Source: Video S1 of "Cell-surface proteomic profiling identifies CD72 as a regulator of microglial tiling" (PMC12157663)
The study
The authors look for cell-surface proteins that affect microglial tiling, meaning the regular spacing of microglia and the separate territories of their processes. They use mixed glia cultures from newborn mice, where microglia grow together with astrocytes and other glia, and test recombinant proteins on them, including CD72.

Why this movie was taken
It is the control for time-lapse imaging of protein-treated cultures. Mixed glia from Cx3cr1-GFP mice were grown for two days on Matrigel containing vehicle only (BSA), then filmed live. The grey signal is GFP, which labels the microglia; the other glia are not labelled. Confocal imaging with a 20x objective, 46 frames about 140 s apart, about 105 min in total. The yellow clock reads hours:minutes:seconds, from 00:00:00 to 01:45:45. The file is a small view of 173 by 173 pixels, with no scale bar visible in the two frames checked.

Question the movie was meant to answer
How do neighbouring microglia and their processes move relative to each other, do they touch, and if so when and for how long?

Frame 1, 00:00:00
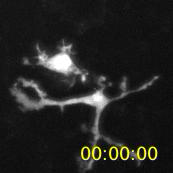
Two neighbouring microglia, the brain's resident macrophages, are growing among unlabelled astrocytes and other glia, which probably fill much of the dark space around them. GFP made from the Cx3cr1 locus fills the microglial cytoplasm, so thick cell bodies shine while thin sheets and fine processes are faint. In the brain, microglia keep their cell bodies spaced apart while constantly extending and retracting processes to survey the tissue; in zebrafish, the long branches depend on microtubules (PMC9674339). How they keep apart is less clear: migrating zebrafish microglia turn away after touching each other (PMC8430210), and a model of retinal microglia finds direct contact most important for regular spacing (PMC8608893). This vehicle control asks how such a pair behaves without added CD72: whether they touch, for how long, and what each does next.

At the start the two cells differ in shape. One is compact, with a rounded body and short, spiky protrusions, plus a faint veil on the side facing its neighbour that is probably a thin lamella. The other is ramified: three main processes leave a small body, one ending in a broad looped sheet, another branching. The compact cell's short arm, with a bright tip, points toward a curled protrusion from the ramified cell's body, but a dark gap still separates them. I see no clear contact, though filopodia too thin or dim to resolve could already bridge it.

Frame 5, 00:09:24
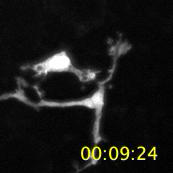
Both microglia rebuild their processes within minutes while their cell bodies barely move. The compact cell repeatedly probes its neighbour: its arm is gone by 02:21, reaches out again by 04:42 as a thin strand that seems to meet the ramified cell's protrusion, is back to a short ruffle by 07:03, and is now extended again, its ruffled tip just short of that protrusion. If the meeting was real contact, it lasted under about 5 minutes. Contact-triggered withdrawal is possible, but the first retraction came without visible contact, so intrinsic cycling of actin growth and collapse could explain both. The ring-shaped tips are probably folded ruffles, perhaps macropinocytic cups.

The ramified cell trades one branch for another: its curled protrusion grows into a long process with a fan-like tip, probably an actin-rich lamella, while the old process beside it retracts completely. Its looped sheet also thins as a new extension grows outward, perhaps because the branches share cytoskeleton and membrane.

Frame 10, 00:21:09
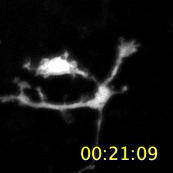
Both microglia now reach toward each other, and they appear to touch at two places. Across the main gap, the compact cell shortens its arm by 11:45 while the ramified cell puts out a faint, filopodium-like strand from the base of its fan-tipped process. The two only come close at 14:06, are apart at 16:27, but by 18:48 a ruffled veil from the compact cell reaches the strand, and at 21:09 a thicker arm is joined to it: about 2 to 7 minutes of contact by 23:30 at the latest, if real. On the compact cell's far side, a ruffle seems to touch the newly spread sheet of the ramified cell's long process at 14:06, and the two have parted by 16:27. Repeated touch and release fits this better than one lasting repulsion, but the strand is near the detection limit, so apparent gaps may hide thin links.

The ramified cell also shifts its cytoplasm: its downward process thins steadily to a thread while its body swells and the fan process thickens, probably as the losing branch's cytoplasm drains inward. Away from the neighbour, a new lamella spreads by 14:06 and shrinks to a knobbed stub by 21:09, so branches also retract without visible microglial contact.

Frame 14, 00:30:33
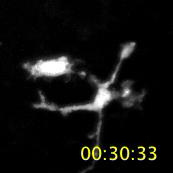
The two microglia part and probe again, so contact neither locks them together nor keeps them away. The joined arm of 21:09 is broken by 23:30, when the compact cell has pulled back to a wisp. It regrows a knobbed arm by 25:51, and by 28:12 its thin, branching tip nearly meets a new strand from the ramified cell. At 30:33 a broader protrusion from that cell faces the compact cell's bright tip across a narrow dark gap, which a dim thread could still bridge.

The ramified cell meanwhile redistributes its growth. Its long process loses the outer extension and loop, and a side veil spreads by 23:30, narrows to a fork and collapses by 30:33. Its tip came close to the cell's own downward process at 25:51, so self-avoidance is possible. The stub facing away regrows into a broad lamella, probably by renewed actin assembly. The downward process stays thin but persists and sprouts a twig, so a shrinking branch can still grow locally.

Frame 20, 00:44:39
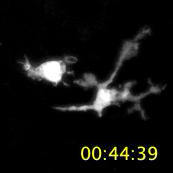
The two microglia now make their broadest and longest visible contact, then part. The compact cell's arm meets the ramified cell's veil at 32:54, thins to a faint thread that still seems to span the gap at 35:15, and is broadly joined to it again at 37:36 and 39:57. By 42:18 the arm is gone. If the thread is a real link, this contact lasted about 7 to 12 minutes; if not, the broad joining lasted about 2 to 7, and the overlap could be only optical. Only the compact cell withdraws, and by 44:39 its body has rounded up and drawn its facing edge back as well; the ramified cell's veil stays and points at the neighbour's fresh ruffles across a small gap. Any repulsion is therefore local and one-sided.

The ramified cell reels in its downward process, which thickens as it shortens to a spike, probably through microtubule loss and actomyosin contraction. The long process loses its fork and tapers. Meanwhile the lamella facing away becomes a branched process, and the fan process shrinks until about 37:36, then spreads and extends, possibly reusing the freed cytoplasm and membrane.

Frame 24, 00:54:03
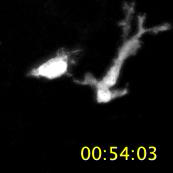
The ramified microglia is polarising, putting its growth into one process and dismantling most others. Its long process shortens steadily and is gone by 51:42, the downward spike is absorbed, and the branched process facing away collapses to a stub. Meanwhile the fan process extends, thickens and splits into several branches. By 54:03 a bright swelling fills its base, separated from the old body by a slight waist. Cytoplasm is probably being pushed that way by actomyosin contraction, perhaps with the nucleus, which could be the start of body movement; GFP alone cannot tell.

The favoured direction leads away from the neighbour, but the veil facing that neighbour survives, while processes with no visible contact are lost, so simple contact repulsion explains this poorly. By 51:42 the veil becomes a forked strand whose tip appears to touch the compact cell's edge; by 54:03 a narrow, dim gap shows, so this contact lasted under about 5 minutes, if real. The compact cell's body sits about a third of its width farther from the neighbour at 47:00 and 49:21 than during the contact at 39:57, then begins to drift back. It keeps ruffling on this side as its body elongates and its far-side protrusions merge into a short taper.

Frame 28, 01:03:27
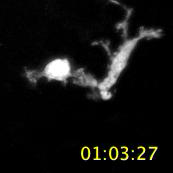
The ramified microglia is moving its cell mass into the favoured process, which strengthens the earlier guess of body movement. The bright swelling spreads along the process until the shaft is a thick spindle, while the old body shrinks to a small rear knob and the stub facing away is absorbed by 01:01:06. Rear actomyosin contraction probably drives this flow; whether the nucleus has moved is still unclear.

Even so, this cell keeps reaching for its neighbour. Its strand stops short of the compact cell through 58:45, then widens by 01:01:06 as a small ruffle from the compact cell enters the gap. By 01:03:27 a broad, ruffled veil seems to join them, though I cannot tell whose membrane is whose. A bud on the shaft also lengthens into a forked branch on the neighbour's side, so growth is not simply directed away. The compact cell rounds up and extends a new far-side ruffle, showing that it still probes in both directions.

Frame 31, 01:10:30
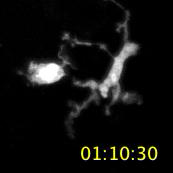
The compact microglia breaks another long contact and shifts its body away from its neighbour, farther than it did after the contact at 39:57. The two cells stay joined through 01:08:09 as the bridge narrows, and a gap opens by 01:10:30: about 5 to 9 minutes of contact, if the overlap is real. The body moves by roughly half its own width between 01:03:27 and 01:10:30, and starts before release, so contact repulsion is possible, but so is independent migration, since its far side was already ruffling and it has drifted back and forth before. Again the ramified cell's strand remains, still pointing across.

Separation doesn't end probing. The ramified cell's side branch extends rapidly over the gap, its tip now close to a new wispy process that probably belongs to the compact cell; I cannot confirm contact.

The ramified cell also loses much of its polarity: its thick leading branch collapses to a blunt stub while a thin upper branch persists, and veils near the old rear grow into branched processes, probably through renewed actin assembly there. The thickest part of the shaft slips partway back toward the old body by 01:10:30, so the forward flow looks at least partly transient.

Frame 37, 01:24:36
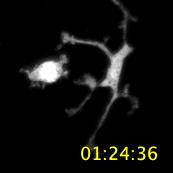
The two microglia settle into a repeated cycle of probing and brief touching along their border, now at two sites. The ramified cell's side branch forks by 01:12:51, and one prong advances until its tip seems to reach the edge of the compact cell's body at 01:17:33 and 01:19:54. At 01:22:15 the prong has shortened to a knob, but a ruffle from the compact cell appears to reach it; by 01:24:36 a gap and a faint remnant are left. This contact lasted about 5 to 9 minutes, if real, and here it is the ramified cell that withdraws, though the parent shaft persists and thickens. The older veil perhaps meets the compact cell's ruffles at 01:17:33, and does so more clearly at 01:22:15, with gaps between and after, so each contact there lasted under about 5 minutes. The compact cell retreats no further, so its earlier shift was not sustained repulsion.

The ramified cell rebuilds its other processes too: one near its rear becomes a long, straight process, mostly by 01:17:33, as the far-side lamella narrows to a hooked twig. The rear knob merges into a body lying along the former shaft, partway between its old site and its farthest advance, so part of the displacement has lasted even though the polarity did not.

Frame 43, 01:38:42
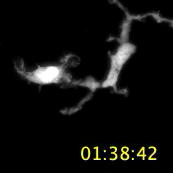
The ramified microglia again shifts its mass away from its neighbour. A twig on its far upper process lengthens from 01:26:57 and leaves the field by about 01:34, while the shaft beneath it thickens and the widest part of the cell body moves along it, probably as cytoplasm flows in. Growth is not purely directed away, however: the downward branch of the old border strand lengthens to a faint thread running past the compact cell until about 01:31:39, then shortens and thickens. Meanwhile the cell dismantles two long processes: the side branch over the gap is gone by 01:31:39, and the straight rear process by 01:34. The thickened side branch was therefore not stable. It was lost after apparently touching the neighbour, so contact-triggered withdrawal is possible, but the rear process had no visible microglial contact; competition for shared cytoskeleton and membrane could explain both losses.

The border contact keeps cycling meanwhile. The ramified cell's old strand comes close to the compact cell at 01:26:57, appears to meet its protrusion at 01:29:18, is separated from 01:31:39 through 01:36:21, and seems joined again at 01:38:42. The first meeting lasted under about 7 minutes, if real. The compact cell stays in place, now elongating and raising large curled ruffles at both ends, so it still probes both ways.

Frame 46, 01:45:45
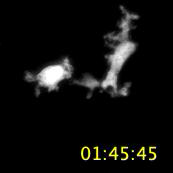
The ramified microglia pulls in its long processes and puts out short ruffles instead. Its far process, which had left the field at 01:38:42, ends inside it by 01:41:03 and is a stub by 01:45:45, along with its sister branch. The downward branch on the old strand shortens mostly after 01:41:03. Since no long process grows in exchange, competition between branches explains this poorly; a cell-wide rise in contractility is possible, as is stress from imaging. The process growth away from the neighbour was thus brief, although the bulk of the cell body stays at the far end of the shaft. The compact cell also loses its large curled ruffles and rounds up.

Touching or near-touching continues to the end. At 01:41:03 only a narrow, dim gap separates the joined strands of 01:38:42, at 01:43:24 they appear to meet again, and a similar dim gap remains at 01:45:45. This could be two brief contacts or one lasting about 5 minutes or more with thin links unresolved. Over the movie, this control pair touched repeatedly, usually for minutes, and neither lasting adhesion nor lasting repulsion followed.

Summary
Two GFP-labelled microglia share a border by constantly rebuilding their processes, probably through actin assembly, microtubule turnover and actomyosin contraction. The compact cell keeps a rounded body and short ruffles, while the ramified cell repeatedly replaces long processes. They first seem to meet at 04:42, then touch and part repeatedly until 01:43:24. After the two broadest contacts (32:54–39:57 and 01:03:27–01:08:09) the compact cell's body shifts away by about a third and then half of its width; the first shift reverses, and the second goes no further.

Between 44:39 and 01:03:27 the ramified cell dismantles most processes and pours its cytoplasm into one directed away from its neighbour. The leading branch soon collapses and the body slips partway back, then moves forward again between 01:29:18 and 01:38:42. Meanwhile it regrows branches, including one that crosses the gap, seems to reach the compact cell from 01:17:33 to 01:22:15, and is gone by 01:31:39. By 01:45:45 its long processes are withdrawn. Many retractions occurred without visible microglial contact, so intrinsic cycling and competition between branches remain as plausible as contact-triggered withdrawal.

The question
The movie answers this partly. The neighbours' processes approach, apparently touch and separate, about eleven times in 105 minutes. Across the main border, apparent contacts appear at 04:42, 18:48–21:09, 32:54–39:57, 51:42, 01:03:27–01:08:09, 01:22:15, 01:29:18, 01:38:42 and 01:43:24; one more appears on the compact cell's far side at 14:06, and one at the side branch from 01:17:33 to 01:22:15. Most are seen in a single frame and lasted under about 5 to 7 minutes. The longest lasted about 7–12 minutes if the thread at 35:15 is a real link; those at 01:03:27 and 01:17:33 lasted about 5–9. Clear gaps at 42:18, 01:12:51 and 01:36:21 show separation, and neither cell stays attached or leaves. The last two contacts have only a dim gap between them and may be one. Frames 140 s apart miss brief events, fine strands are near the detection limit, and one label cannot separate touching from overlap. One pair also cannot establish typical behaviour or a CD72 effect.

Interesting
1. The ramified cell keeps a border veil in nearly the same place from 54:03 to 01:45:45, although its body moves and other processes turn over. The veil may be anchored to Matrigel or an unlabelled astrocyte. I am confident of its persistence but not of the cause. Adhesion and astrocyte markers, or local laser cutting, would test this.

2. The ramified cell's mass moves into an existing process between 54:03 and 01:03:27, slips partway back by about 01:12:51, and advances again by 01:38:42. Microglia may thus reposition their bodies along a process in bursts with partial return. The displacement is clear; nuclear movement is a guess. A live nuclear dye and myosin II inhibition would test it.

3. The response after contact differs by site: after 32:54–39:57 and 01:03:27–01:08:09 the compact cell withdraws while the ramified cell's strand remains, but after the side-branch contact it is the ramified cell's prong that withdraws. The kind of process, such as an anchored strand or a free tip, could therefore matter more than which cell it belongs to, but confidence is low with one pair. Membrane labels of two colours and many pairs, compared with retractions without contact, would test it.

